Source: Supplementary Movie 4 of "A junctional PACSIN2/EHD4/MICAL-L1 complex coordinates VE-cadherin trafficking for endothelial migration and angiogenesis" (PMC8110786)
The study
The authors use cultured human umbilical vein endothelial cells (HUVECs) and mouse retinas to study how proteins linked to membrane trafficking, including EHD4, relate to the adherens junctions that hold endothelial cells together, and to cell migration and vessel sprouting. They are interested in asymmetric adherens junctions, which form where one cell pulls on its neighbour.

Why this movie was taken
It compares live junctions in control cells and in cells depleted of EHD4 by shRNA. Two panels side by side, labelled in the frames: left, shControl (non-targeting shRNA); right, shEHD4 (per the matching figure, a mix of two shRNAs). Both express VE-cadherin-GFP, shown in greyscale; VE-cadherin is the adhesion receptor of these junctions, so bright signal reports where it is located. Widefield microscopy, 60x oil objective, one frame every 45 s for about 64 min; the printed clock (minutes:seconds) runs from 00:00 to 63:45. No scale bar is visible in the frames supplied.

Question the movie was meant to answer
Do the shape and behaviour of VE-cadherin junctions over time differ between control and EHD4-depleted cells, and if so how?

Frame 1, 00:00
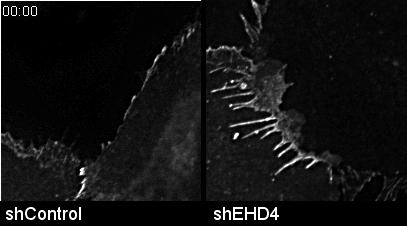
Endothelial cells form one continuous vessel lining by binding VE-cadherin on one cell to VE-cadherin on the next, with catenins coupling these adhesions to actin. The border must hold yet keep remodelling: actomyosin pulls on it, lamellipodia push across it, and endocytosis and recycling renew its receptors. EHD4 belongs to a family of membrane-remodelling ATPases that work in endocytic trafficking, so its depletion tests whether such trafficking shapes junctions under uneven pull.

The control cells begin with a mostly narrow, continuous border. VE-cadherin lies along it in thin, slightly serrated segments, becomes a looser mesh on one stretch, and concentrates in short, bright plaques where the left and right cells meet, probably near a three-cell corner. The cell above them carries almost no reporter, so along its borders the signal comes almost wholly from one side.

In the EHD4-depleted cells, VE-cadherin is drawn into long, nearly parallel fingers roughly perpendicular to the main border, all reaching into the left-hand cell. Strands also slant from the right-hand cell's upper and lower borders toward two other neighbours. This one-sided pattern fits asymmetric junctions under tension, although a still frame cannot show which cell pulls. At the finger bases, VE-cadherin spreads through a broad, spiky-edged membrane sheet, probably where the two cells overlap. Bright spots near some fingers could be vesicles or finger tips. One pair of fields cannot yet separate an EHD4 effect from local variation, and finger stability remains to be seen.

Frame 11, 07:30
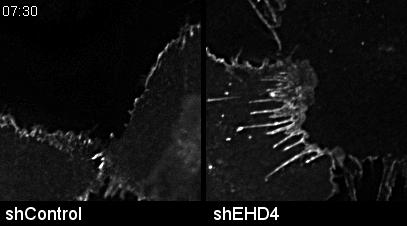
The left-hand EHD4-depleted cell now moves its edge forward, carrying the junction with it. Its VE-cadherin-bearing sheet advances in lobes over or under its neighbour; the lower lobe pushes out first, then the upper one rounds out and the cleft between them closes. This is probably Arp2/3-driven lamellipodial growth. Behind the front, VE-cadherin gathers from diffuse sheet into many short parallel fingers, suggesting that new overlap is turned into adhesion.

The right-hand cell gives ground on its other sides too: its upper and lower borders shift inward, and VE-cadherin strands trail from them into the neighbours there. It may therefore be pulling away from three cells at once, so the left cell's advance could be drawn forward as well as pushed. In other endothelial work, such fingers extend from a leading cell into the front of its follower, which engulfs them (PMC13404086); this fits the polarity here.

Most older fingers persist. Several lengthen as their bases move with the front while their tips lag, as stretched tethers would. One upper finger fades near its base and leaves an isolated segment, and bright puncta remain nearby, possibly internalised remnants.

Control cells remodel too: their left border shifts and condenses from mesh to a serrated band. The corner plaques move but persist, and a spiky border emerging below supports a three-cell corner.

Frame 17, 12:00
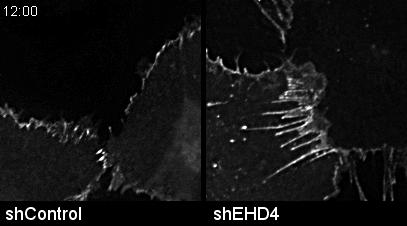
The left-hand EHD4-depleted cell keeps advancing, but its activity shifts along the edge. The upper lobe gains only a little ground while a new VE-cadherin-bearing lobe pushes out below it, between finger bases, from about 09:45. Behind the upper lobe, VE-cadherin sharpens into bright parallel bars, supporting the idea that fresh overlap matures into adhesion, probably as actomyosin pulls on it.

The fingers persist, but their tips behave differently. Several middle tips now follow the front, so those fingers slide or shorten, while the long lowest finger lengthens from a nearly fixed tip. Another finger thins along its shaft but keeps a bright bulb, probably an early stage of detachment or internalisation. The isolated segment bends and shortens without vanishing, so any clearance is slow.

Control cells also form oblique spikes: VE-cadherin near the corner separates into short strands, and the plaques resolve into small parallel bars. Finger-like junctions therefore form without EHD4 loss; length and extent differ here.

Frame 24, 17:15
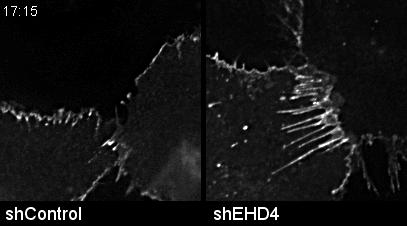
The front of the left-hand EHD4-depleted cell keeps advancing while the adhesion behind it consolidates. VE-cadherin bars at the upper lobe lengthen toward the front and replace much of its diffuse sheet, and the middle sheets condense into bright meshes joining finger bases in pairs. A small, faint lobe swells between these regions near 16:30 and partly recedes by 17:15, so protrusion still comes in local bursts.

Fingers now mostly travel with the front by losing length at their tips. The thinning finger breaks from its bulb early on; the bulb stays put while the new tip moves away. An upper finger leaves its bright tip behind too. This supports detachment under stretch, perhaps with internalisation, and the remnants persist for minutes. The lowest finger's tip now creeps forward, more slowly than its base.

Control cells keep short, tooth-like junctions on the left border. Their corner plaques shift and trail a faint oblique strand, while the right border smooths and its end near the corner breaks into dots, so remodelling and local VE-cadherin loss occur without depletion.

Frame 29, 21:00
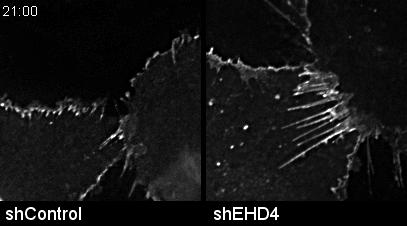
The left-hand EHD4-depleted cell keeps advancing, but protrusion now shifts to the lower end of its front. A small lobe beside the upper fingers fills in by about 18:45, and from about 19:30 a faint VE-cadherin sheet spreads beyond the finger bases toward the lower junction corner. Most fingers shift with the front at similar length, and the lowest tip keeps pace better than before. One middle finger's tip lags and thins, so it stretches while its neighbour slides. The isolated segment rounds into a spot, consistent with, but not proving, internalisation.

At the upper corner, a loop of junction resolves into a single strand as the corner moves forward, and the nearby border straightens, suggesting increasing tension. Along that border, a diffuse spiky patch spreads into the left-hand cell, probably a new overlap, then partly shortens.

In control cells, the corner plaques lengthen into parallel bars beside a faint VE-cadherin sheet, resembling a small version of the depleted cells' array. Their right border reverses its earlier smoothing, becoming wavy and hooked.

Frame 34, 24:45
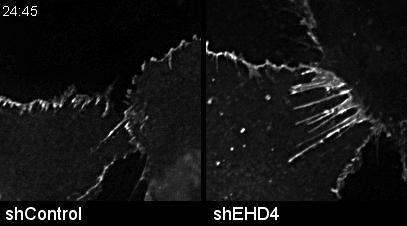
The left-hand EHD4-depleted cell still advances, but its front looks less protrusive and more pulled. The small spikes ahead of the finger bases withdraw, and the diffuse VE-cadherin between bases thins into concave arcs, probably as actomyosin gathers the overlap between anchored fingers. The lagging middle finger holds its tip until about 22:30, then its thin tail shortens abruptly and the tip moves forward, suggesting stretch followed by release. The lowest finger slides with the front, whereas the upper bars lengthen, their tips creeping rearward. The round spot shed earlier from an upper finger's tip drifts away from the front, consistent with, but not proving, internalisation. Where the right-hand cell meets the lower neighbour, a long VE-cadherin strand thins and shortens as the corner moves up to it.

Along the upper border, the diffuse patch rounds out, then collapses into short spikes. The border becomes wavier, so its earlier tautness was transient.

In control cells, the corner bars consolidate into one main finger while the sheet behind them clears into a thin border. Spikes below disappear, leaving a smoother edge. The control array is thus simplifying while the depleted one persists.

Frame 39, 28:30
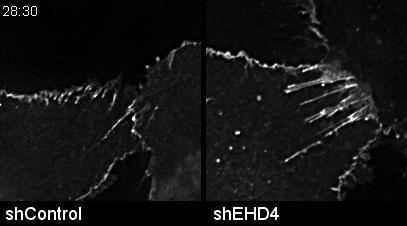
The left-hand EHD4-depleted cell switches back from gathering its overlap to protruding. From 25:30 a faint VE-cadherin sheet refills the concave arcs and bulges beyond the middle and lower finger bases, probably a new lamellipodial burst; by 28:30 another lobe widens at the upper corner.

The fingers respond individually. The upper bars lengthen at both ends, as do adhesions that are stretched while still gaining attachment. The middle tips follow the front, and two neighbours converge at a bright knot, while a thin finger beside them fades. The lowest finger stops sliding: its tip creeps rearward while its base advances, and its shaft dims and separates into two segments, probably yielding under stretch. The round spot drifts farther rearward, again compatible with internalisation.

In control cells, the left border orders into short oblique teeth, and the main corner finger persists, moving with the corner. The right border loses VE-cadherin, leaving sparse dots beside the corner. Control junctions are therefore also under directional remodelling, but build shorter, less extensive fingers.

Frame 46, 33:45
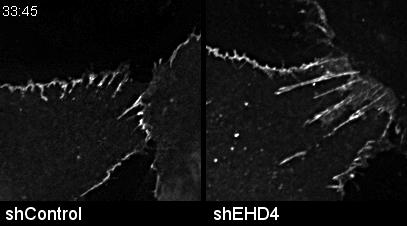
The lowest finger of the left-hand EHD4-depleted cell now breaks, bearing out the earlier sign of yielding. Its shaft thins as the base advances, and by about 32:15 the far segment is left as a curved, still bright strand while the shortened finger stays with the front. Adhesion thus fails along the shaft before the VE-cadherin at the far end is cleared. Meanwhile the front bulges past the middle and lower bases, and its VE-cadherin sheet develops fine parallel streaks, probably adhesions aligning in new overlap. The upper finger lengthens rearward, the middle tips hold while their bases advance, and a thin neighbour shortens. Short parallel teeth form along the lower border.

In control cells, the main corner finger bends, then shortens sharply between 30:00 and 31:30, leaving only a faint trace, probably after release of its tip. Teeth on the left border become fewer and more distinct, and the lower border straightens. So both conditions lose adhesion at finger ends, but the depleted cell leaves a brighter remnant and keeps a larger array.

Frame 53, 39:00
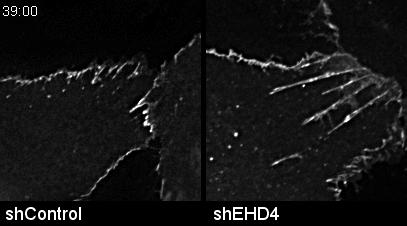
Both conditions now turn fresh overlap into discrete adhesions, but the control cells separate them from the border faster. As the left control border moves forward, its teeth stretch and pinch near their bases: one hooked tooth leaves its VE-cadherin-rich bulb behind by about 36:00, others follow, and the longest tooth thins into dots after 37:30. The resulting row of puncta persists to 39:00, so detachment is not immediate clearance; some may be endocytic, though diffraction-limited spots cannot show this. The control corner finger shortens, and the lower border smooths into an arc, probably under tension.

In the EHD4-depleted cells, the streaked sheet between fingers clears from about 36:00, leaving concave arcs, probably actomyosin gathering the overlap again. The upper finger lengthens rearward while a thin neighbour shortens, and VE-cadherin concentrates in a knot on the lower finger. The broken strand remains elongated and drifts rearward, perhaps carried by cortical flow. The lower border's teeth loosen into a spiky mesh.

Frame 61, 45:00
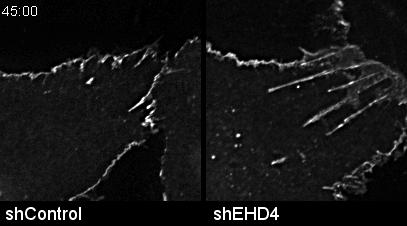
Detached VE-cadherin now fares differently in the two fields. In control cells, most of the small puncta behind the left border fade by 45:00, while its largest tooth breaks near the base by about 42:00 and leaves a compact, bright bulb. The bulb stays put as the border moves on, so the border is shedding adhesion, probably before endocytosis or disassembly. The corner finger reverses its earlier shortening: parallel strands merge into one spike, whose tip holds as its base recedes, probably under stretch. The lower border turns from a smooth arc to a wavy line and thins at the corner, suggesting lost tension.

In the EHD4-depleted cells, the long fingers persist. Three tips stay nearly fixed while the front advances, whereas the thin neighbour's tip moves forward. VE-cadherin on the lowest finger spreads out of its knot. The broken strand shrinks to about half its length, with a faint fragment at its forward end, but its total VE-cadherin signal barely falls. It is therefore compacting rather than clearly being cleared. The remnant is much larger than the control puncta, so its slower loss need not reflect EHD4. The lower border partly condenses into a narrower line.

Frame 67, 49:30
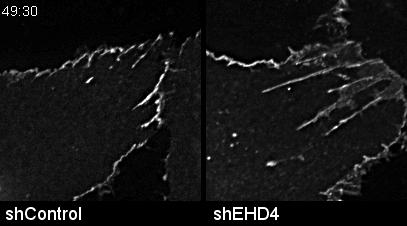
Both conditions again turn loose VE-cadherin into aligned adhesions. In control cells, the plaque cluster at the corner becomes a narrow border with a short, bright second spike, nearly parallel to the persistent main finger, probably as actomyosin tension extends along the corner. Teeth beside the corner lengthen into oblique strands, while VE-cadherin thins on the adjoining right-hand border and fragments where the lower border nears the corner. The shed bulb narrows and loses about a quarter of its signal but is not cleared.

In the EHD4-depleted cells, protrusion moves to the upper corner. From about 46:30 a VE-cadherin mesh with puncta spreads along the upper border, probably new overlap, while the border beside it thins and sharpens, suggesting tension. Two long finger tips move rearward, but nearby spots and the remnant shift similarly, so flow or drift may contribute. The broken strand compacts into a bulb joined by a thin thread to its fragment, so the two had probably not separated fully.

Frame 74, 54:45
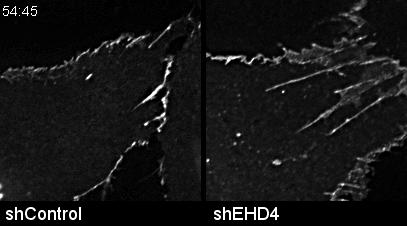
Control cells reach toward each other beside the corner and enclose a small dark opening. From about 51:00 the left-hand cell, probably by a lamellipodium, spreads a faint, loop-edged VE-cadherin sheet along the wedge that separates it from the right-hand cell. By 54:45 the sheet meets the right border, leaving the opening behind it, which has been widening since about 52:30. The opening is about as dark as the almost unlabelled third cell that occupied the wedge, so it may be that cell still showing through or a real gap between cells. The tooth beside it slides forward with the border, so its tip is not firmly anchored. The main corner finger keeps its tip nearly in place and gathers VE-cadherin toward its base, while the second spike thins without clearly detaching its bulb. The shed bulb still persists.

In the EHD4-depleted cells, the upper mesh resolves into long strands parallel to the existing fingers, so the array enlarges by maturing new overlap. Existing fingers lengthen mainly as their bases advance. The remnant's thread breaks into dots. One spot moves rearward while the others shift slightly forward, so drift of the field cannot explain its movement; vesicle transport is possible.

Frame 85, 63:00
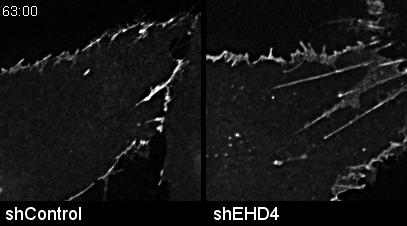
Control cells now concentrate adhesion along one line at the corner. The main finger and the border above it straighten into a single thick VE-cadherin strand, probably aligned by tension, while the border below thins into beads and the second spike fades to a faint thread with a separate tip spot. The opening beside the corner is unstable: it extends upward along the wedge by 57:00, narrows and divides around 57:45–60:00 as if flanking membrane spread across it, then rounds out again by 63:00 with faint strands inside. This fits overlapping membrane that spreads and withdraws, but because the third cell is almost unlabelled it is unclear whether that uncovers the cell or opens a true gap. The tooth above it shortens and merges with the advancing border.

In the EHD4-depleted cells, all the long fingers persist; the uppermost tip moves forward slightly and the lowest tip rearward. The upper sheet condenses into a narrower, spiky border, leaving a curved strand behind, so not all of the new overlap became lasting fingers. A patch along this border spreads, then condenses by 61:30. The remnant bulb remains, so clearance is slow.

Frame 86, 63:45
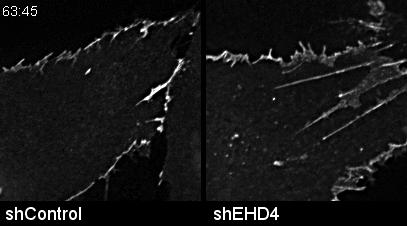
Over this last 45 s neither junction network changes its organisation. The VE-cadherin fingers of the EHD4-depleted cells keep their length and spacing, and the sheet joining their bases shifts only slightly, so these adhesions are stable on a scale of seconds even though they were remodelled over minutes. The remnant bulb, the control cells' shed bulb and the opening beside the control corner also persist.

Across the hour, both conditions form, stretch and shed finger-like adhesions. Control cells mostly keep them short along a narrow border, apart from one thick corner strand, whereas the depleted cells maintain a parallel array, whose longest member runs about twice that strand's length, and a wider VE-cadherin overlap. This fits a role for EHD4 in limiting or resolving asymmetric junctions, perhaps by helping VE-cadherin leave them through endocytic trafficking. The movie does not show that mechanism: detached VE-cadherin lingers in both conditions. The depleted front also moved faster while it stayed in view, which alone could draw fingers out, and one pair of fields cannot exclude other local differences in tension or migration.

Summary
VE-cadherin joins endothelial cells across borders that must hold while the cells move. Protrusion makes new overlap, pull probably aligns its VE-cadherin into fingers, and stretched fingers slide, shorten or break. Both conditions did this.

The left-hand EHD4-depleted cell advanced until much of its front left the field at about 39:00, its fingers trailing behind. The right-hand cell gave ground to two other neighbours as well, with VE-cadherin strands reaching into them, so it was probably pulling away while the left cell followed. Lobes pushed forward to about 12:00, and VE-cadherin behind them sharpened into bars by 17:15. The overlap between fingers was gathered (24:45), refilled (25:30–33:45) and cleared again (from 36:00). The lowest finger broke by about 32:15, and its remnant compacted but persisted. By 49:30 a few very long fingers remained, their tips slow or nearly fixed.

Control cells also migrated. Their border formed short teeth (17:15–33:45) and shed bulbs as it moved forward (36:00–45:00). A corner finger shortened around 30:00–31:30, regrew, and had merged into a thick strand by 63:00. From about 51:00 a sheet enclosed a dark opening beside the corner, either a gap or the almost unlabelled third cell.

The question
Partly. Within this pair of fields the difference is clear. EHD4-depleted cells carry long, parallel VE-cadherin fingers and broad overlap from 00:00 onward, and the longest still span much of the visible cell at 33:45, 49:30 and 63:45. Control junctions are mostly narrow, with short teeth that detach or merge within minutes (33:45, 49:30). Their one large corner finger matched the depleted cells' starting lengths at 28:30, but even as a thick strand at 63:00 it reached only about half their final longest. So depletion accompanies longer, more persistent asymmetric junctions, not a new kind of junction; the study's scratch-wound movie (Supplementary Movie 5) also shows fingers in both conditions. Cause stays open here: there is one field per condition and no rescue, the depleted front advanced about 1.7 times as fast as the control left border to 33:45, and the control borders with the upper cell are labelled almost only from one side. VE-cadherin-GFP alone cannot show whether endocytosis or recycling is altered, although in the study's EHD4-GFP movie (Supplementary Movie 3) EHD4 gathers along such fingers in the cell they reach into.

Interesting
1. The depleted array coarsens: about ten fingers at 00:00 become seven at 24:45 and four or five, much longer, by 39:00, before strands from the upper overlap join. Load may concentrate on survivors as others fade, merge or break. I am fairly sure of the trend, less of the cause. Finger tracking with laser cutting or a VE-cadherin tension sensor would test it.

2. Detached VE-cadherin lingers in both conditions. The depleted remnant lost only about a fifth of its signal in the half hour after 32:15, and the smaller control bulb about two fifths in the 20 min after 43:30. Separation and clearance may be distinct steps; in other work VE-cadherin is internalised from the trailing end of such junctions (PMC4947187). Persistence is clear; whether remnants are surface membrane or endosomes is not, and two objects cannot set a rate for each condition. Surface antibody with acid wash, a pH-sensitive tag or dynamin inhibition could tell.

3. In the depleted cells, VE-cadherin overlap repeatedly spreads and then clears into concave arcs between fingers, suggesting alternating Arp2/3-driven protrusion and actomyosin gathering. Elsewhere, Arp2/3-driven lamellipodia lay down VE-cadherin plaques that cluster as they retract (PMC5738342). I am moderately sure of the alternation; its drivers are a guess. Imaging actin and myosin alongside VE-cadherin, with Arp2/3 or ROCK inhibition, would test this.

